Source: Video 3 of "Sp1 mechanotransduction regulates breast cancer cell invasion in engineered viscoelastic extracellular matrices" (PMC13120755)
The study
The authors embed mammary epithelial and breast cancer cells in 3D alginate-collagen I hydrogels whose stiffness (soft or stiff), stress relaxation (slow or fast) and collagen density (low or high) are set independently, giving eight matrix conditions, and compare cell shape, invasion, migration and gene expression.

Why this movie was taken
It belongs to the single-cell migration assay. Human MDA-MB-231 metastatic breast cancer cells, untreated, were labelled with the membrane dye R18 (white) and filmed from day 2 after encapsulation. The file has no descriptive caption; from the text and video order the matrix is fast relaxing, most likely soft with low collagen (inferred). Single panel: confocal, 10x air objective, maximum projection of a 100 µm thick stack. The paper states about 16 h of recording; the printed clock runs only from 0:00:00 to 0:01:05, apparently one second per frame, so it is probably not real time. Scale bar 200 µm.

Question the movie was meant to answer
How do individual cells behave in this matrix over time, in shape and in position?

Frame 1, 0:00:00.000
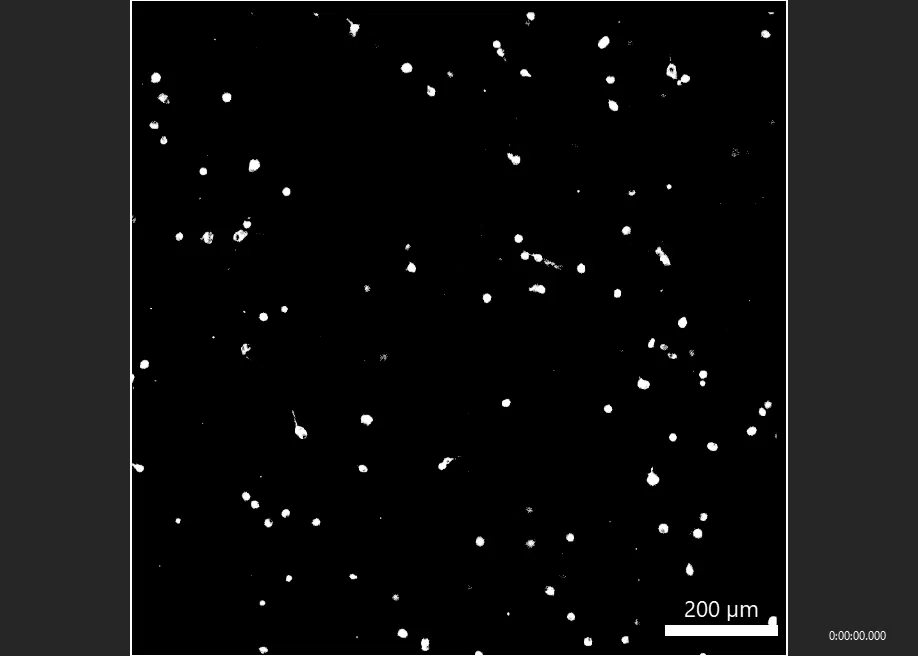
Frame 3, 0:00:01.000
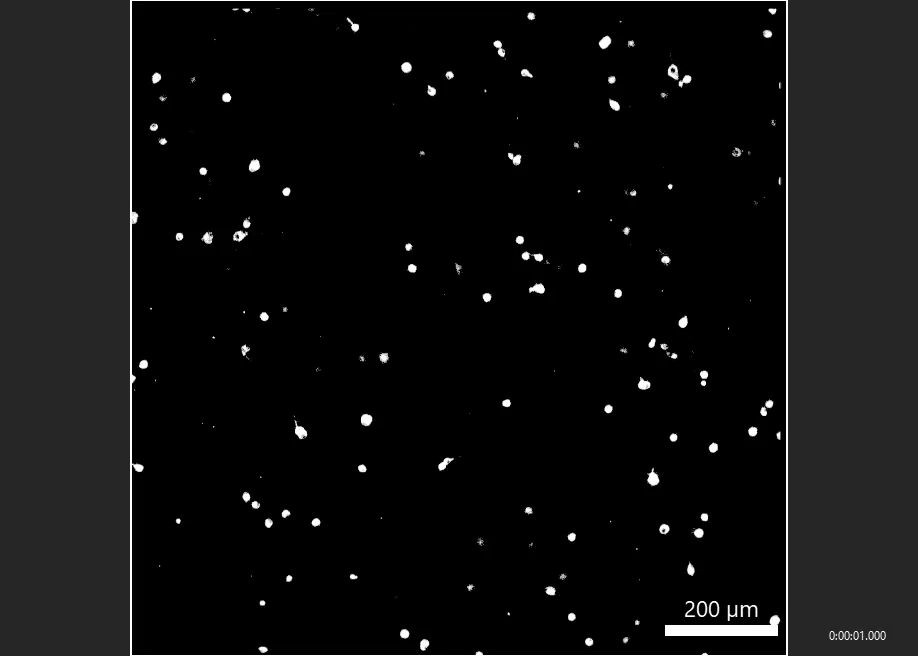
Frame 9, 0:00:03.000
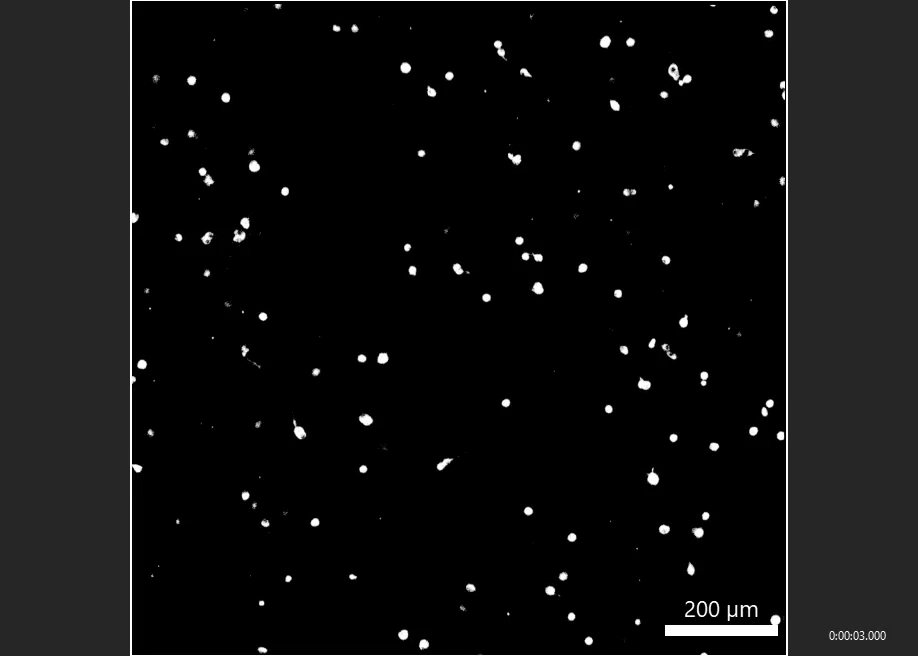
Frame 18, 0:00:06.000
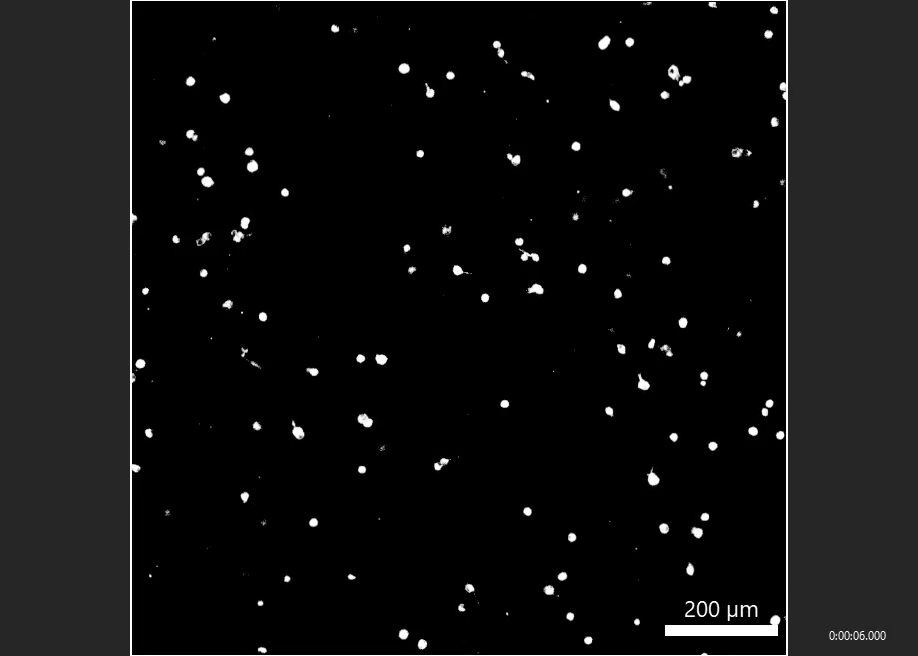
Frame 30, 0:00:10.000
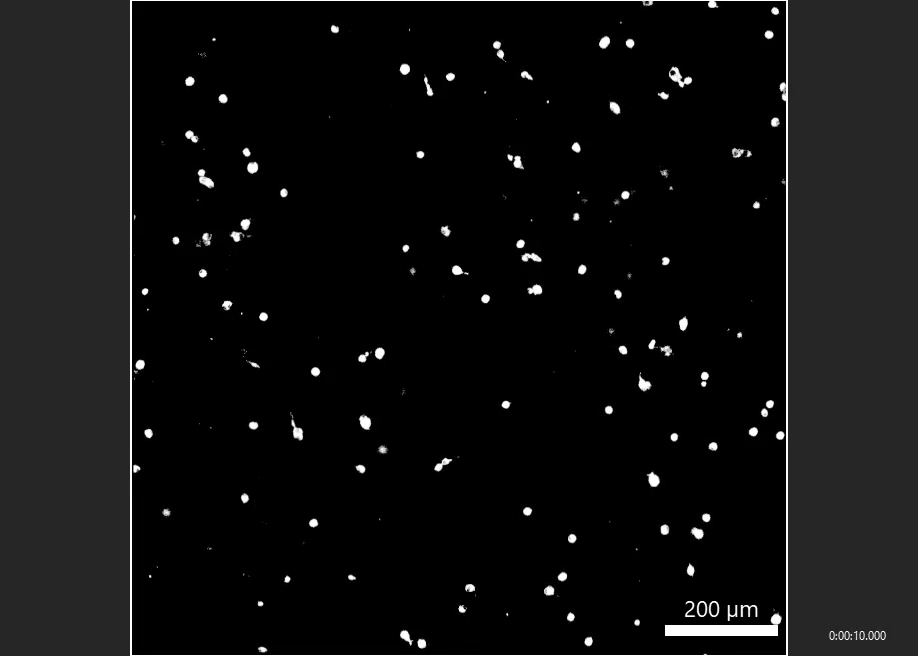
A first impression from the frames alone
Mottled cells turn into a stable, straight, beaded strand while a near-touching neighbour stays intact. Seen: two mottled, partly hollow bodies are present at frame 1. Side fragments appear by about frames 12-30 and thin lines by frame 56. By frames 95-111 the bodies are largely replaced by a beaded row about 110 µm long, which then changes little to frame 195. The round cell directly above keeps its shape. The cell further left intermittently puts out speckles along the same line (about frames 67 and 122-165). Established: dying cells can fragment into vesicles along thin membrane processes, and migrating cells can leave beaded retraction fibres. Inference: this may be directed fragmentation of dying cells along a collagen bundle or a crack in the gel. Dispersal over several cell diameters in a confining mesh would be unusual, because debris should stay in the original pocket. The strand's long stability argues against freely floating debris. The match with the horizontal scan axis remains a serious artefact concern.

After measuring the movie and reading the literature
Beaded strand is probably two stretching live cells
Two cancer cells that seem to break up into a row of beads are more likely alive and stretching thin arms along one line, with their dim parts hidden by the movie's contrast setting, although cell death was not tested.

The first reader saw two mottled cells turn into a stable beaded strand and proposed dying cells fragmenting along a fibre or crack. Neither life nor death was tested: this assay has only a membrane dye, shown as a projection. What follows concerns one strand.

The strand is real. Two ring-like bodies become a near-horizontal row about 110-130 µm long, and the round neighbour does not change. Its pieces rise steadily, from about 5 to 12.

Its stability is not real. After it has formed, its self-similarity still falls from 0.85 to 0.38 over 24 images, as during its formation. One blob, belonging to one of the two bodies, travels about 24 µm outward, returns about 14 µm and goes out again, then settles for the last 15 images. The third cell in the row makes six arm episodes of 14-23 µm that shorten again, with its body intact.

Display adds to the beaded look. The background here is cut to zero in 94.5% of sampled values, against under 1% in Video 4. In Video 4 a similar row is a chain of stretched cells joined by faint links. Cutting that movie's background raised the piece count in 18-20 of 26 images and lowered it in 5-6. In Video 7 one ordinary spindle cell becomes a beaded row. Beaded rows occur in 4 of 5 other movies opened, and not in the soft-slow control at the three times viewed.

Two measurements go the other way. The strand ends at 0.68 of its first signal, whereas 21 stationary objects keep a median of 0.98; only three of those are unsaturated, and two of the three fall as far. And elongated cells in this same movie hold their shape better (0.77, n = 11) than the strand, which resembles those of Videos 4 and 7 (0.42 and 0.50). Together with the rising piece count, this keeps cell death at about 22%. I put live, stretching cells at about 68%.

What sets the line is untested. The paper's reflectance panels show short fibres, but in fields too small to rule out a long bundle.

The paper already reports protrusions extending and retracting in this condition and cites this movie; Fig. 3a is cropped from another part of it. The nearest earlier work describes the same cell line cycling protrusions and opening lasting channels over 50 µm long in plastic alginate gels. Only the joining of two neighbours into one row is left, from one example. A linear-display stack with a viability dye and collagen reflectance would decide.

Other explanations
Fragmentation of dying cells, possibly along a fibre or crack (first reader): ~22%, raised from 12%. For: mottled rings at the start, pieces 4.9 to 12.2, signal to 0.68, no re-rounding, right end settling late. Against: a 24 µm outward move, 14 µm return and second outward move of one blob; continuing rearrangement. Dying cells can be active for hours, so this is not excluded.

Scan-line, projection or display artefact as the whole cause: ~6%. For: row close to horizontal, maximum projection, clipping shown. Against: arms persist for several images; only 2 of 27 elongated-object detections (5 images, not independent) in Video 3 lie within 15° of horizontal, and Videos 2 and 7 have other main axes. Overlap at different depths cannot be tested without the stack.

Retraction fibres or trails left by departed cells: ~4%. For: thin beaded lines. Against: the two main bodies do not leave, and one blob moves outward twice.

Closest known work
Nearest: PMC6175826 (opened). MDA-MB-231 in alginate-rBM plastic gels make oscillatory protrusions that extend and retract, are 10-20 µm or longer and last hours, and open channels 2-3 µm wide and in some cases >50 µm long. Same: cell line, alginate gel, cycling processes on a line. Differs: rBM, LifeAct label, no beaded chain described. What is left as new is only that two neighbours form one row of about 110-130 µm, in one example.
PMC13120755 (source, opened): same movie and protrusion cycles; strand not singled out.
PMC4490561 (opened): beads-on-a-string protrusions of dying monocytes, up to eight cell lengths, with beads shed. Same: look. Differs: leukocytes, induced apoptosis.
PMC12967523 (opened): R18 enters cells, labels ER and autophagy-related structures in yeast and mammalian cells, and endosome-associated puncta in yeast; makes a punctate pattern in live cells plausible, untested here.
PMC6863396, PMC4589685: search summaries only, not opened.

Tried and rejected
Frozen-debris test: the row decorrelates unlike the round neighbour and several static specks, but other isolated specks also decorrelate, so this does not prove life.
Bleaching control: went against the live reading (0.68 versus median 0.98, n = 21), but is weak because only 3 objects were unsaturated.
Clipping Video 4: rise in 18-20 of 26 images, fall in 5-6; the first scoring, at matched threshold in six images, was mixed.
Scan-axis bias: none found, but adjacent cells contaminate the count.
Left-half tracking: the automatic track swaps between blobs; not used.
Supplement figure images: not displayable.

